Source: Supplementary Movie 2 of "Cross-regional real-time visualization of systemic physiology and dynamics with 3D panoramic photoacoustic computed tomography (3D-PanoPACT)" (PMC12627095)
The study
The authors build a photoacoustic scanner (laser pulses in, ultrasound out) that images blood vessels in 3D, label-free, in living mice, from single organs to the whole body.

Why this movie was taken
To test functional imaging of the whole brain during a drug challenge. An anaesthetised nude mouse, with part of the parietal bone removed and the scalp sutured, receives sodium nitroprusside (a clinical blood-pressure-lowering vasodilator) through the tail vein over 180 s. Images at 800 and 1064 nm are unmixed into oxygen saturation of haemoglobin (sO2; violet/blue 30% to red 100%) and normalised total haemoglobin (HbT; blue 0.6 to pale green 1), laid over grey vessel anatomy. Top: grey overview with boxed regions. Lower left: whole-brain sO2 (scale bar 5 mm). Lower right: Circle of Willis, the arterial ring at the brain base, as sO2 and HbT (2.5 mm). Imaging is at 0.5 Hz, played 200 times faster; the printed clock runs 0 to 20 min. Whether clock zero is exactly injection onset is not certain.

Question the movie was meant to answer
Do sO2 and HbT change in brain vessels over the recording, and if so where and when?

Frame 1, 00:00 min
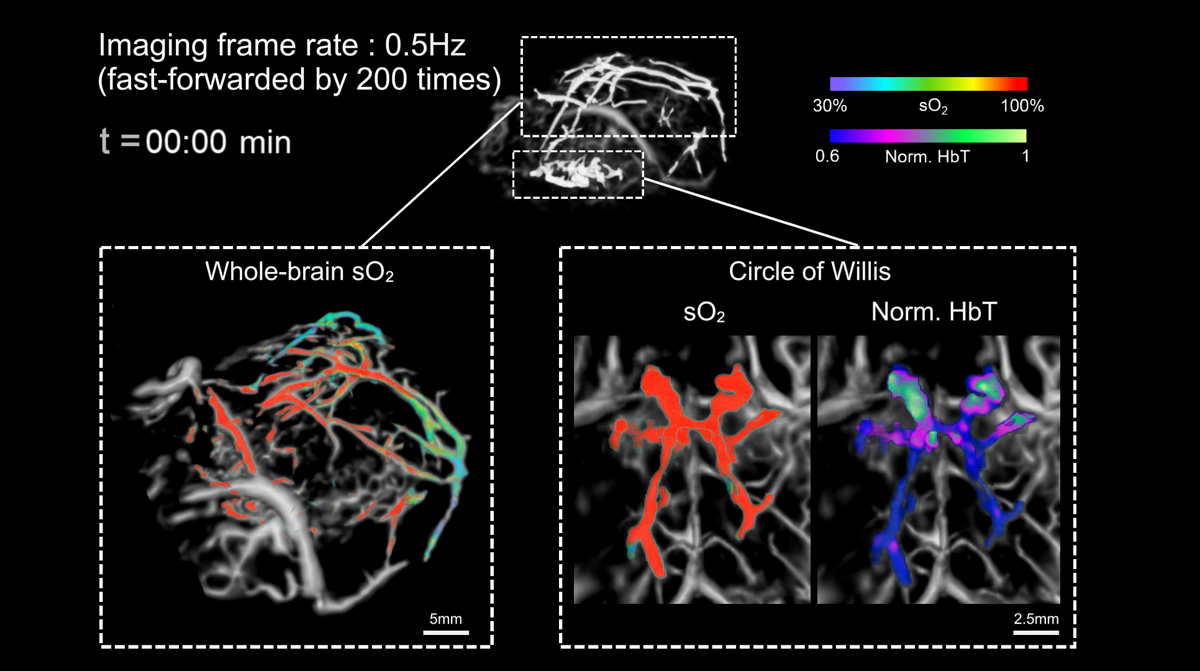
The brain's blood supply is shown at rest or very early in the challenge, with haemoglobin itself as the contrast. Arterial blood enters at the base through the carotid and basilar arteries. The Circle of Willis links these inputs and distributes blood to the cerebral arteries; capillaries unload oxygen to neurons and glia, and veins and dural sinuses carry the depleted blood away. Nitroprusside releases nitric oxide, which raises cGMP in vascular smooth muscle and relaxes arteries and veins, so systemic pressure falls. Cerebral arterioles normally dilate to defend flow. If pressure drops too far, flow slows, tissue extracts more oxygen from each volume of blood, and sO2 should fall, typically most in veins.

At 00:00 the Circle of Willis reads near 100% sO2, as expected of well-oxygenated arterial blood, apart from two small low spots, at the tip of a short end branch of one long limb and on the inner margin of the other. Many whole-brain vessels are similarly high, while some superficial and peripheral trunks read roughly 50–70%, probably draining veins, so an arteriovenous oxygen difference is present. The scalp is in place over the brain, so the outermost of these could be scalp rather than brain vessels. HbT varies along the Circle, approaching 1 in some branch ends but nearer 0.6 in the long limbs; blood content and light delivery at depth both contribute. Changes from this pattern will be more telling than its absolute values.

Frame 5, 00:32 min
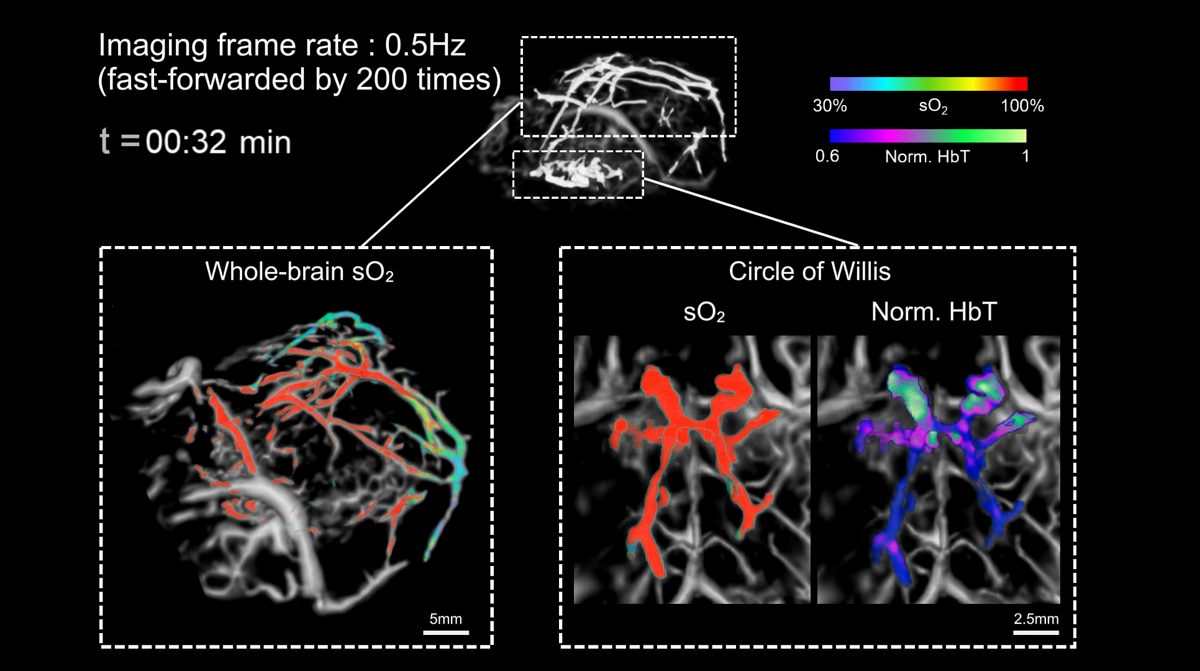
The brain's oxygen supply is, if anything, running slightly ahead of its use through the first half minute. In the peripheral trunk, the strand that continues from the crown rises from about 64% to 75% sO2, and the loop near the crown gains a little, while the neighbouring strand and the far end of the trunk stay level. Blood may be passing through part of the tissue faster than oxygen is being used, as early arteriolar dilation would allow. The rise comes in a single step, so it must persist to be separated from settling of the measurement.

Arterial blood in the Circle of Willis stays near the 100% ceiling, and its HbT edges up by about 0.01–0.02 in the branch ends, both lateral branches and the central junctions. Slight dilation of these arteries would do this, but the change is only about twice the usual wobble of these readings.

Nitroprusside acts within a minute or two in other work, so an early effect of a slow infusion is possible, not certain. There is no sign yet of the extra oxygen extraction that would follow a serious loss of flow. Because arterial haemoglobin is nearly saturated, the Circle's sO2 would reveal little about a modest change in flow.

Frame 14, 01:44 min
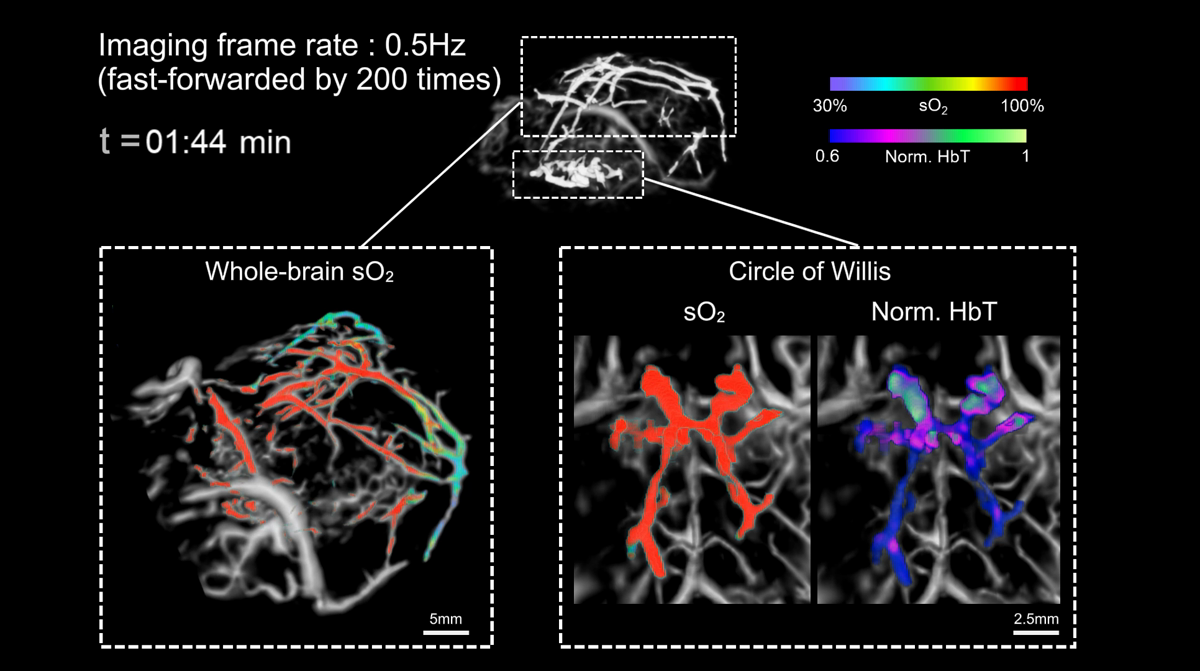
The Circle of Willis is beginning to hold less haemoglobin while its blood stays fully oxygenated. HbT keeps its slight early gain until about 01:20, then falls below its starting level in the branch ends, the central junctions and, most clearly, one lateral branch, from about 0.75 to 0.70. The long limbs already sit near the scale's floor, so a further fall there would be hard to see.

If nitroprusside acted only by widening these arteries, their HbT should rise. A fall suggests that systemic effects are winning: relaxed veins elsewhere probably pool blood, cardiac filling and arterial pressure drop, and the basal arteries are less distended. Dilution by the infused fluid, or less light reaching the skull base, could also contribute.

Oxygen supply still meets demand. The higher sO2 seen earlier in the strand of the peripheral trunk nearest the crown has persisted and grown slightly, to about 78%, so it is less likely to be measurement variation. Early dilation of brain arterioles, keeping flow up as pressure starts to fall, would explain it, though flow is not measured.

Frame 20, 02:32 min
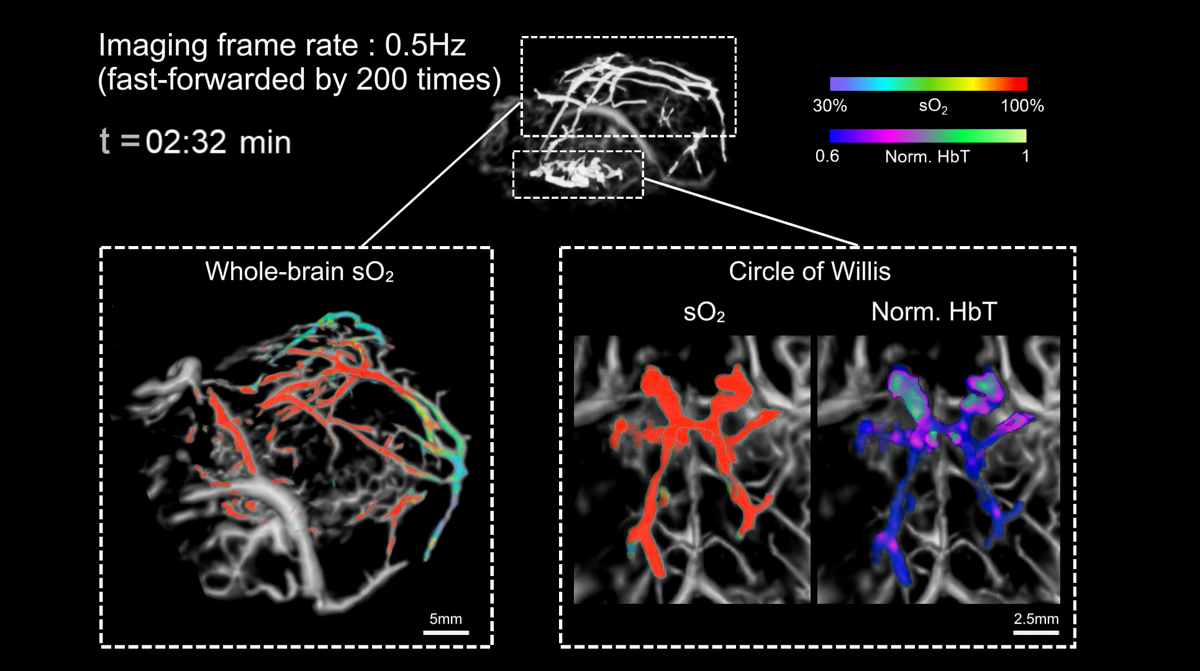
The Circle of Willis continues to lose haemoglobin slowly, and the fall is uneven. HbT drops in both lateral branches and the central junctions and slips in one branch end, while the opposite branch end keeps its higher values. This continued decline supports less distended basal arteries as nitroprusside lowers systemic pressure, although pressure is not measured here and the patchiness leaves room for dilution or uneven light delivery.

Arterial blood in the Circle's main channels stays near 100% sO2, so the lungs are probably still loading oxygen well. One new low reading appears late, in a short side branch midway along one limb, which drops slightly below the ceiling; the low spots on that limb's end branch and the opposite limb's margin were there from the start. HbT in these limbs is low, and a weak signal makes unmixing less reliable, so the new reading need not mean desaturated arterial blood.

The probable draining veins hold their early gain in sO2, with no fall anywhere in the peripheral trunk. Autoregulation may still be preserving flow, or the lower metabolic demand of anaesthesia may be providing reserve.

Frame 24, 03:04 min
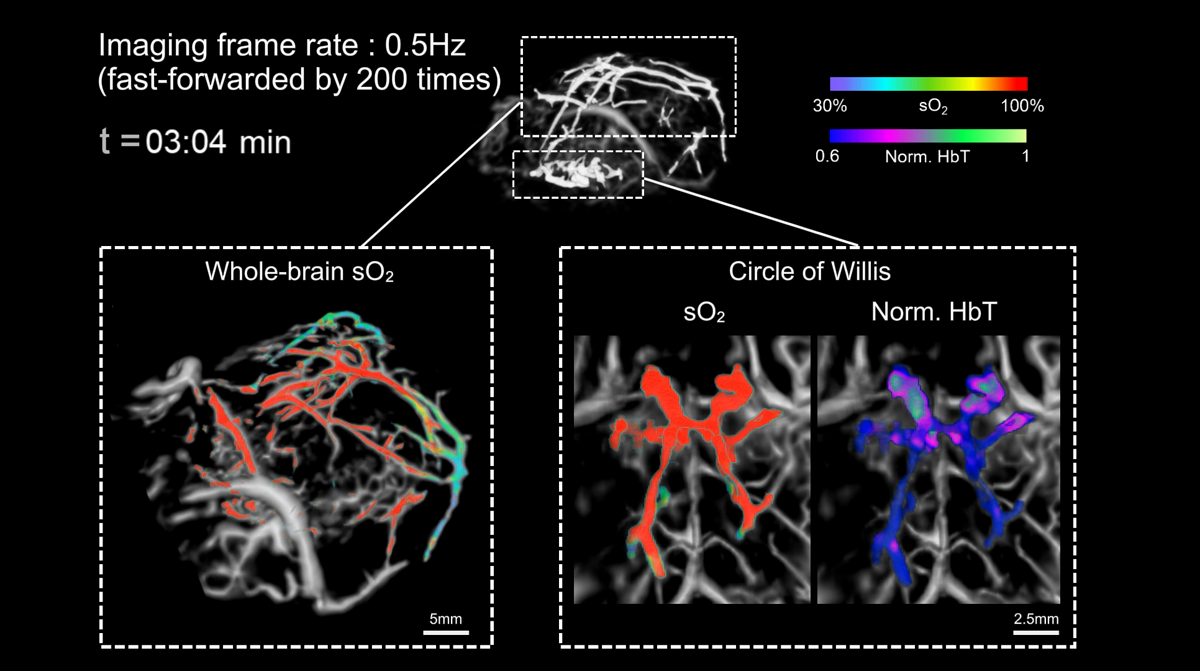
The arterial ring keeps losing haemoglobin, and low-oxygen readings now grow steadily in its long limbs. The small side branch on one limb falls from about 90% to mid-range sO2, and by 03:04 the far ends of both limbs have dropped below the ceiling. The progression makes random unmixing error, suggested earlier, less convincing as the whole explanation.

Slow flow alone should hardly desaturate such large arteries, because most oxygen leaves further downstream. Blood may be arriving less oxygenated: in mice given nitroprusside, arterial sO2 did fall, though less than venous sO2, and impaired gas exchange in the lung was suggested (PMC9110749). Alternatively, as arterial haemoglobin falls, nearby venous or tissue signal may bias these low-HbT limbs, while the ring's centre still reads near 100%.

HbT also slips in the lateral branches, the central junctions and both branch ends, consistent with falling pressure. The probable draining veins do the opposite of what greater extraction would produce: the peripheral trunk's strand nearest the crown gains again, to about 83% sO2, and the crown's outer edge rises slightly. Tissue flow is therefore probably still keeping up, or exceeding need, even as the basal arteries lose blood. If clock zero marks infusion onset, dosing is just ending.

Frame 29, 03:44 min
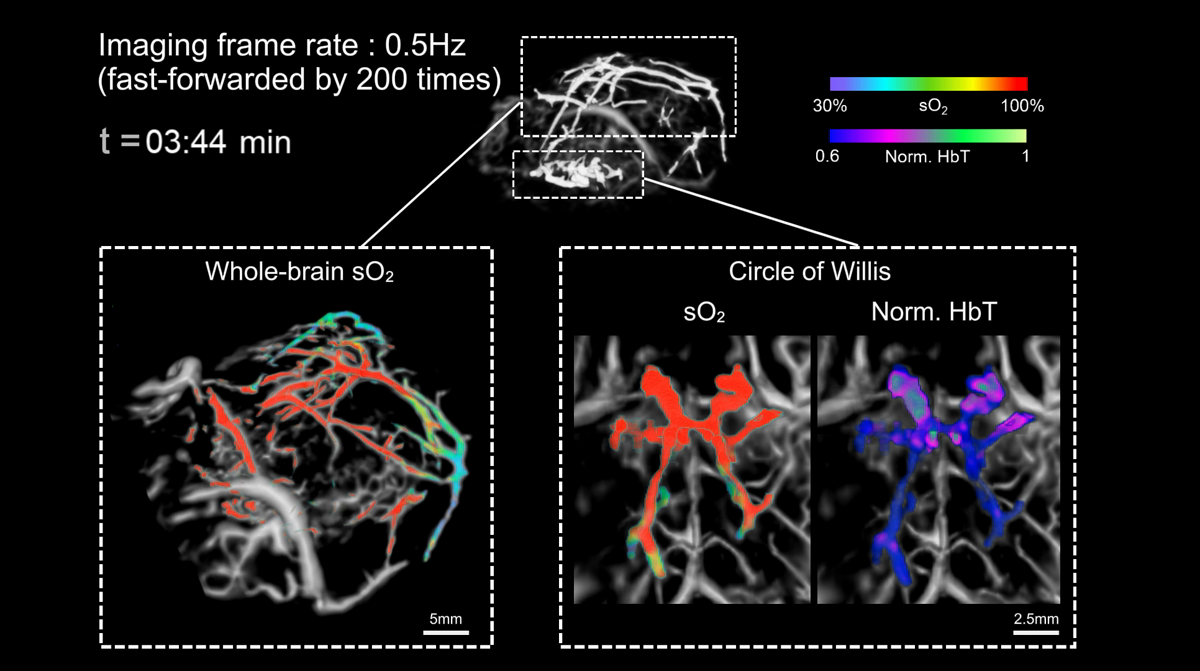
Oxygen readings keep falling in the Circle of Willis's long limbs, and the fall is spreading rather than flickering. The far end of the first limb slides from just below the ceiling to mid-to-high sO2 by 03:44, its small end branch falls too, and the low readings along the opposite limb's inner margin and tip extend. The centre and the upper branches remain near 100%.

That split weakens the idea of poorly oxygenated blood arriving from the lungs, which should affect connected arteries more evenly, although differing inflow routes or the capped scale could hide a shared fall. Sluggish flow with oxygen diffusing through the walls, or growing venous and tissue contamination of these low-haemoglobin limbs, could explain a local change.

HbT has nearly levelled off in the ring's junctions and in the branch end that fell last, so haemoglobin loss has probably slowed there; the limbs sit too near the floor to judge.

The superficial vessels turn from gain to loss: by 03:20 the peripheral trunk's strand nearest the crown has dropped from about 83% to 77% sO2, and the loop and the crown's outer edge slip by 3–4 points. The brain's early oxygen surplus is ending, and this is probably the first venous sign of rising extraction.

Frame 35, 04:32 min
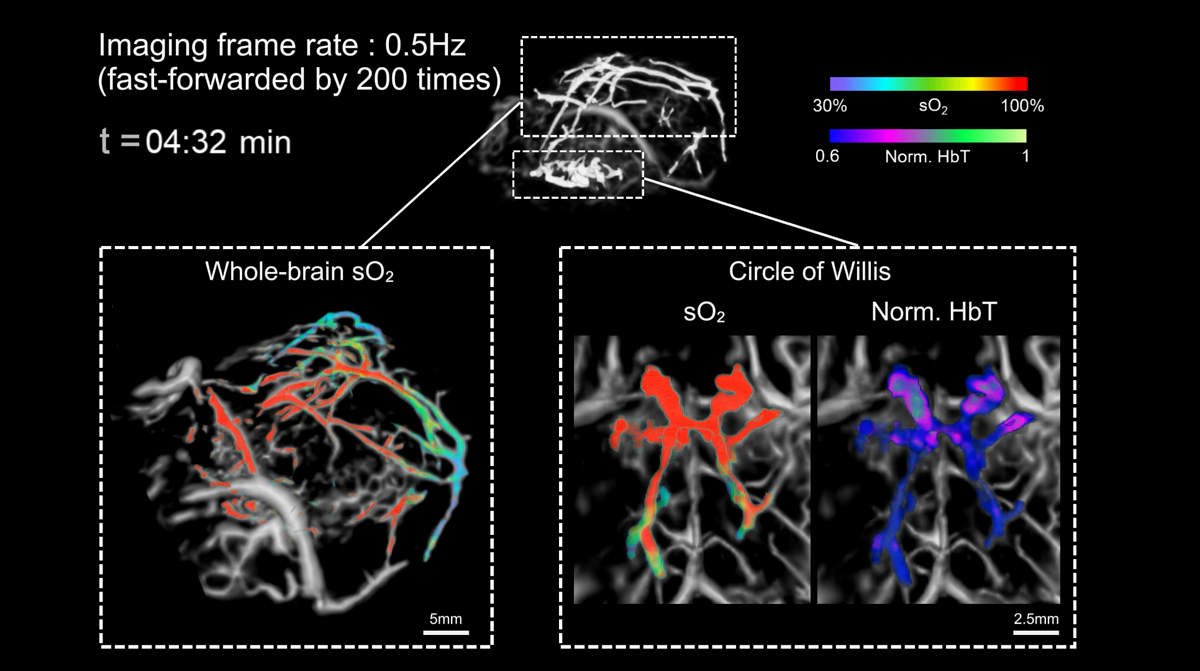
Oxygen is now falling in the superficial brain vessels as well as in the arterial ring. The vascular loop near the crown slides from high toward mid-range sO2, mid-range readings creep along the margin of the neighbouring trunk, and the peripheral trunk loses its remaining higher readings. The fall builds gradually and is clearest by 04:32, so the small venous hint noted earlier now looks real. If these vessels are veins, the brain is probably extracting more oxygen from each volume of blood as falling pressure outstrips autoregulation; flow is not measured here.

The Circle's limbs also lose more oxygen, now on both sides: the first limb drops to mid-range at its far end and at its fork, and low readings spread along the opposite limb, while the centre stays near 100%. Falls at so many sites weaken a purely local explanation and bring poorer arterial oxygenation back into contention, partly hidden by the capped scale.

HbT slips again in the central junctions and both branch ends, so its earlier levelling off was at most a pause. If infusion began at clock zero, the response is outlasting it, though nitroprusside itself normally wears off within minutes.

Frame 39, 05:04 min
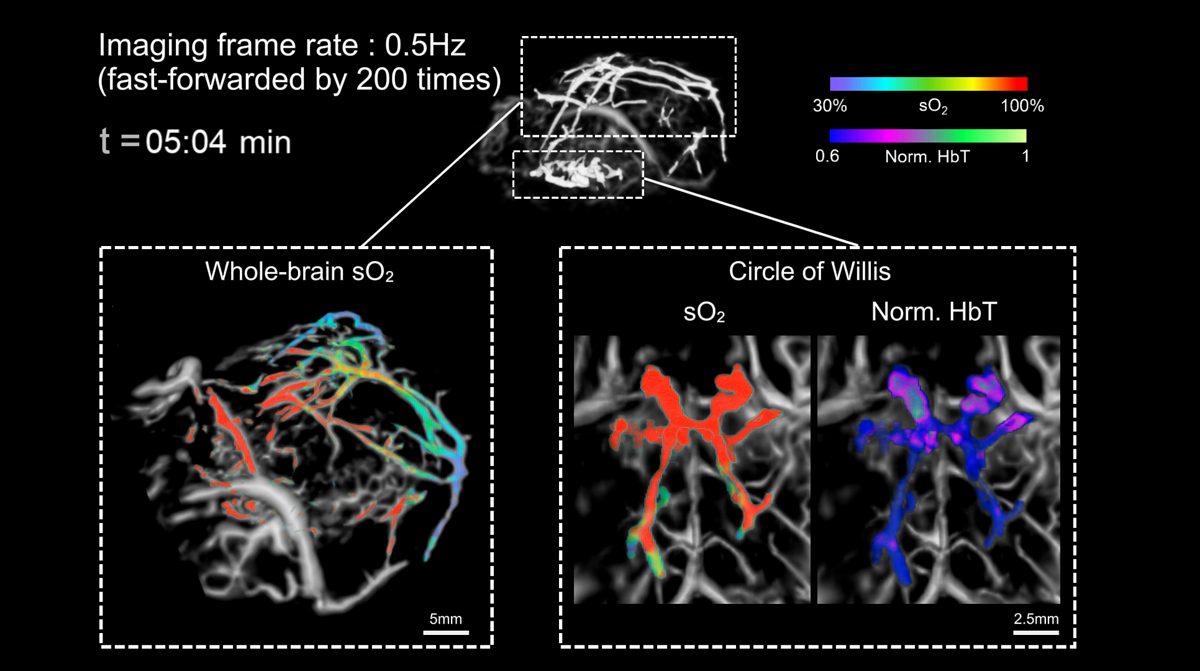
The brain's superficial drainage loses oxygen over a longer stretch by 05:04. The main trunk near the crown has left the 100% ceiling for about 82% sO2, its connecting branches have slipped too, the vascular loop has gone from about 81% to 67%, and the peripheral trunk has fallen toward the low end. The map of these vessels is refreshed only about every half minute, so the fall looks like one step but may have been gradual, and the capped scale hides earlier loss in the trunk.

The likeliest reading is slower flow with oxygen use continuing, so more is extracted from each volume of blood. In mice given nitroprusside, venous sO2 fell much more than arterial sO2 as pressure dropped and microvessels narrowed (PMC9110749). Cyanide released by nitroprusside would, if it blocked respiration, raise venous sO2 instead, so it is unlikely to dominate here.

The Circle of Willis has passed the bottom of its own dip in places: by about 04:48 the opposite limb and the first limb's middle begin to regain oxygen, while the first limb's far end remains mid-range and the centre stays near 100%. HbT in the junctions and branch ends stays at its low level. The contrast between easing arterial and deepening venous readings favours greater extraction over poorer arterial oxygenation, though the ceiling could hide a small arterial fall.

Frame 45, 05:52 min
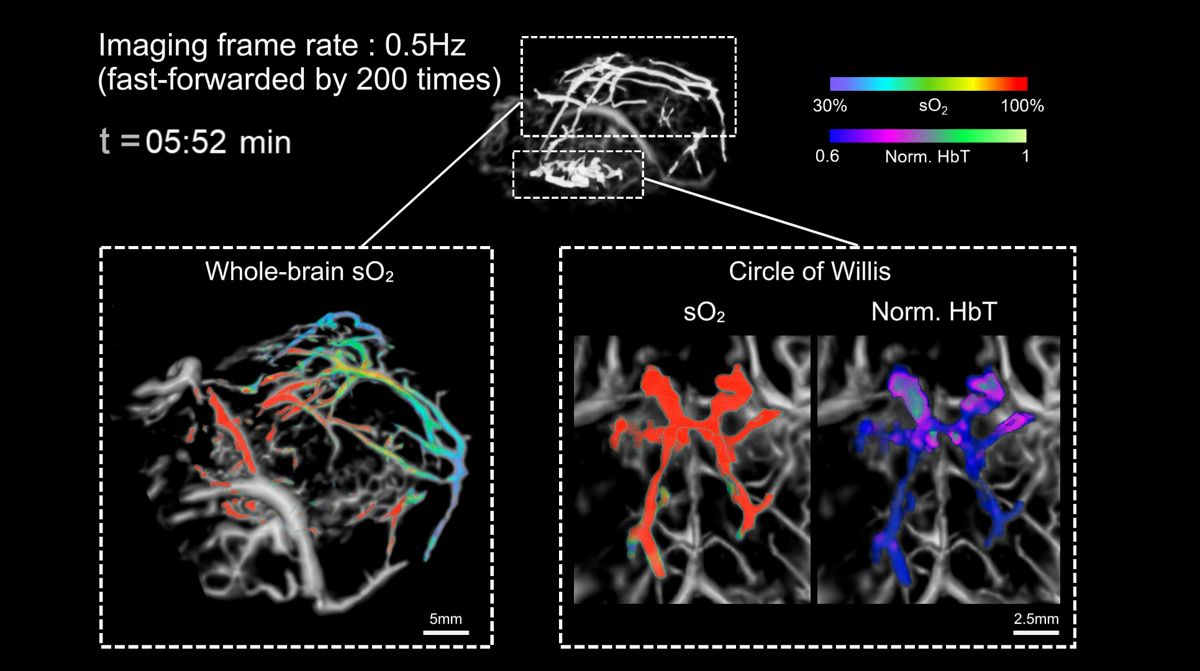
The arterial ring's recovery becomes general while the brain's superficial drainage keeps losing oxygen. In the Circle of Willis, the far end of the first limb climbs from mid-range back to near 100% sO2, most clearly by 05:52, and its side branches rise partway with it. HbT edges up in both upper branch ends and a lateral branch, so the basal arteries may be refilling as nitroprusside wears off and pressure returns, although the limbs' own HbT stays near the floor.

Meanwhile, the main trunk near the crown slips further below the ceiling, and its connecting branches and the loop drift lower, more slowly than before 05:04. Blood crosses a mouse brain in seconds, so simple transit delay cannot explain this split. Tissue flow probably remains too low for demand, keeping extraction high. The opposite trends further weaken poor arterial oxygenation as the cause of the venous fall; the limbs' earlier dip may have been local or partly an unmixing bias.

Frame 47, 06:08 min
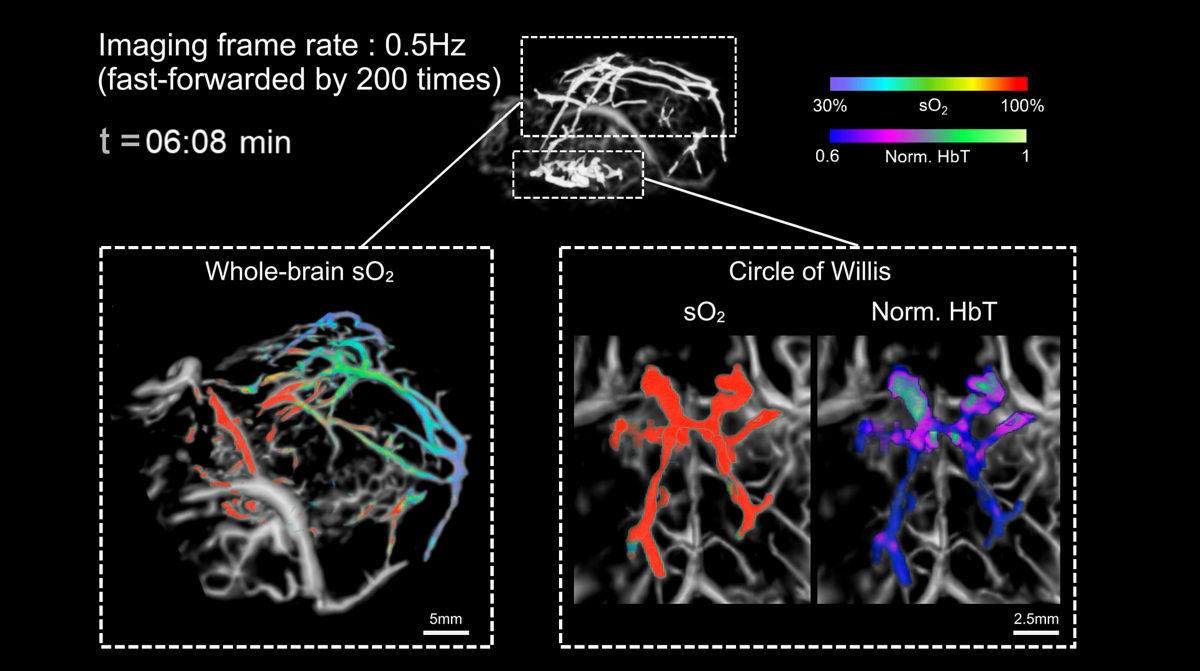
The two ends of the brain's circulation keep moving apart: the arterial ring refills with fully oxygenated blood while the superficial drainage loses more oxygen. In the Circle of Willis, the first limb's mid-limb side branch returns to near 100% sO2 and the opposite limb's low margin shrinks. HbT jumps by 0.03–0.05 in most upper segments, including both branch ends, the lateral branches and the central junctions. The limbs' oxygen readings recover although their HbT stays near the floor, so low haemoglobin alone probably did not cause their earlier dip.

Near the crown, the main trunk falls from about 75% to 58% sO2 at the 06:08 update, and the loop, the connecting branches and the peripheral trunk fall with it. These maps refresh only about every half minute, so the true speed is unknown.

Fuller basal arteries therefore need not mean restored tissue flow, and my earlier reading of pressure recovery is only one option. In mice given nitroprusside, large arteries stayed dilated for many minutes while cortical microvessels narrowed and venous sO2 fell (PMC9110749); the same combination would fill the ring and still starve tissue. A measurement link is also possible: two-wavelength readings at depth depend on the blood the light crosses first (PMC13334587), so desaturating surface vessels could raise the Circle's apparent HbT and sO2 at the same moment.

